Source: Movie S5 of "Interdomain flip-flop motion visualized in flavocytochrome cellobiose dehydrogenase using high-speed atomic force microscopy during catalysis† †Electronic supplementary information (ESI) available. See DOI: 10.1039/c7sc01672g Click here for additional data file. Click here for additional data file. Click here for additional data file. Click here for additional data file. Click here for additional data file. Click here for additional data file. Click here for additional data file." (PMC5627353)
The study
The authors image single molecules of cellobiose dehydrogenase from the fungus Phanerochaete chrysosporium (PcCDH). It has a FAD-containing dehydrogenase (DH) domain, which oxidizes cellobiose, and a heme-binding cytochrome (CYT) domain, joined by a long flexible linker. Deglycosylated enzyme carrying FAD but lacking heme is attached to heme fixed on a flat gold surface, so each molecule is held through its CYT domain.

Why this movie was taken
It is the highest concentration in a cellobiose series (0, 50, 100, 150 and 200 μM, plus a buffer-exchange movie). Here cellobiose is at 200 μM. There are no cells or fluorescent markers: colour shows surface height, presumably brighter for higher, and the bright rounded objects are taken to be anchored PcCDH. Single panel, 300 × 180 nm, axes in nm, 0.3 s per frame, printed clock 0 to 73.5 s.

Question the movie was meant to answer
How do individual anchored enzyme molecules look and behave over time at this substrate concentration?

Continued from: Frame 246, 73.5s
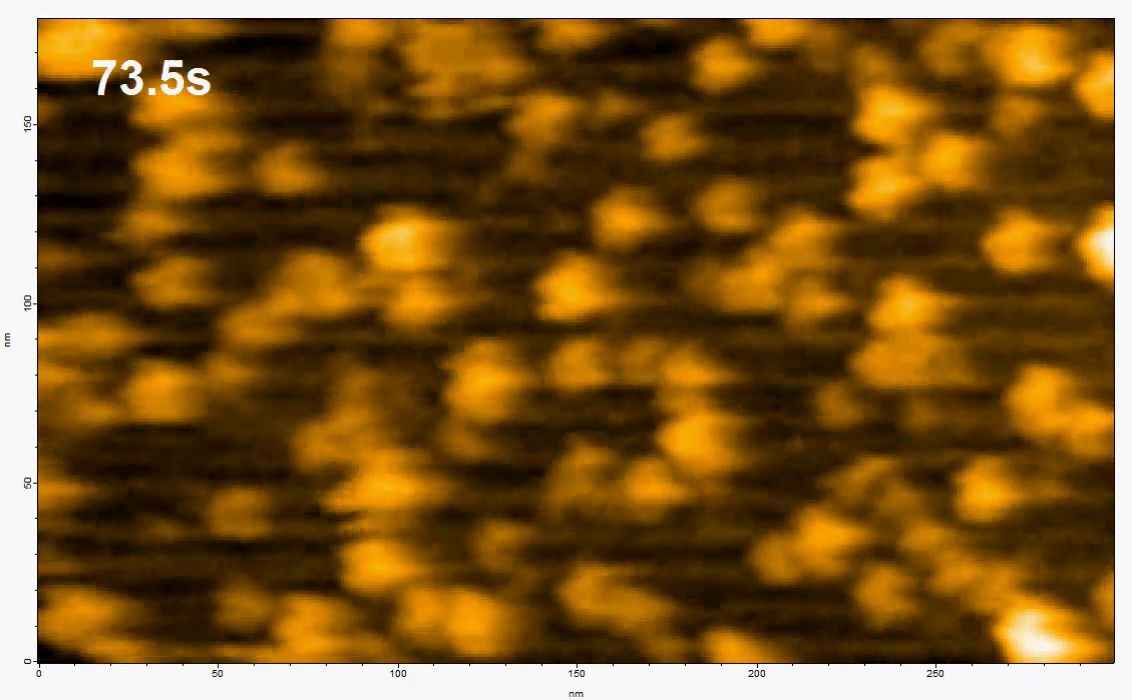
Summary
Cellobiose dehydrogenase oxidizes cellobiose at the FAD in DH. From other work, electrons then pass singly to the CYT heme, and the linker lets the domains dock and separate (PMC4507011). Here gold-bound heme should hold CYT, leaving DH freer.

From 0 to 53 s, most enzyme bodies kept their places relative to neighbours while a minority showed low parts that streaked, paused as lobes and moved again. Some were mobile from the start, including the upper-left enzyme and the material beneath the tall protein right of centre. Others alternated: a pair near the right edge streaked or branched at 5–8 s and again at 18.6–23.1 s, and one of the upper-right trio was mobile at 28.8–31.2 s after a long quiet spell. A few low pieces appeared or vanished (36–40 s). At 53.7–55.2 s the tip probably lost the surface. The same neighbour pattern returned at 55.5–55.8 s, so most anchors held. Local motion then continued to 73.5 s, clearest at upper left and lower right. DH swinging on its linker is the likeliest cause, but loosely held protein and tip pushing remain possible.

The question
Largely answered. At 200 μM cellobiose, individual enzymes look like anchored bodies, some compact and others with a low, intermittently mobile part; the upper-right trio keeps its triangle at 0, 33.6, 55.8 and 73.5 s. Some low parts rearrange within one 0.3 s frame (62.7 to 63 s; 73.2 to 73.5 s), and mobility differs between molecules and over time. The best candidates for DH motion are the upper-left enzyme and the tall lower-right protein (55.8–73.2 s).

The companion movies suggest that this motion depends on cellobiose. About 4% of the protein-covered area changes strongly between successive frames here, against 3% at 150 μM, 0.4% at 100 μM and almost none at 0 or 50 μM or after buffer exchange. They show different patches of surface, though, and the 150 and 200 μM images have a noisier background, so tip condition could contribute. No movie shows which domain moves or reports catalysis. Frames at 53.7–55.2 s do not count.

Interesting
1. Single enzymes alternate between quiet and mobile spells, some lasting seconds (the trio member at 28.8–33.6 s). Slow switching between docked and free DH could explain this. The enzyme in solution turns over about 16–28 times per second with an added electron acceptor (PMC7789494), but a related CDH manages only about 0.04 per second with oxygen (PMC3654988), so these spells cannot yet be set against catalytic cycles. I am moderately sure of the switching, unsure of the cause. Supplying an acceptor, using a catalytically inactive mutant, or varying tip force at fixed cellobiose would separate substrate binding, turnover and tip effects.

2. Some low parts keep or return to the same shape. The lobe beneath the centre-left enzyme stays about 18 nm from the body's centre for nearly the whole movie, and the bar beneath the tall protein right of centre recurs (42.9, 49.8 s). DH may have preferred resting positions, set by the linker or the surface, but a lobe that never leaves could simply be a neighbour. I am fairly unsure. Sparser attachment, altered linker lengths and isolated CYT would test it.

3. Neighbours join and part reversibly (15.3–23.1, 23.7–24.3, 62.7–63 s). One enzyme's DH might touch another's CYT, perhaps allowing electron transfer between molecules. Low material does bridge the bodies, but tip broadening can exaggerate contact and its function is speculative. Mixing DH-inactive and CYT-inactive enzymes, densely or sparsely, would test for shared electron transfer.

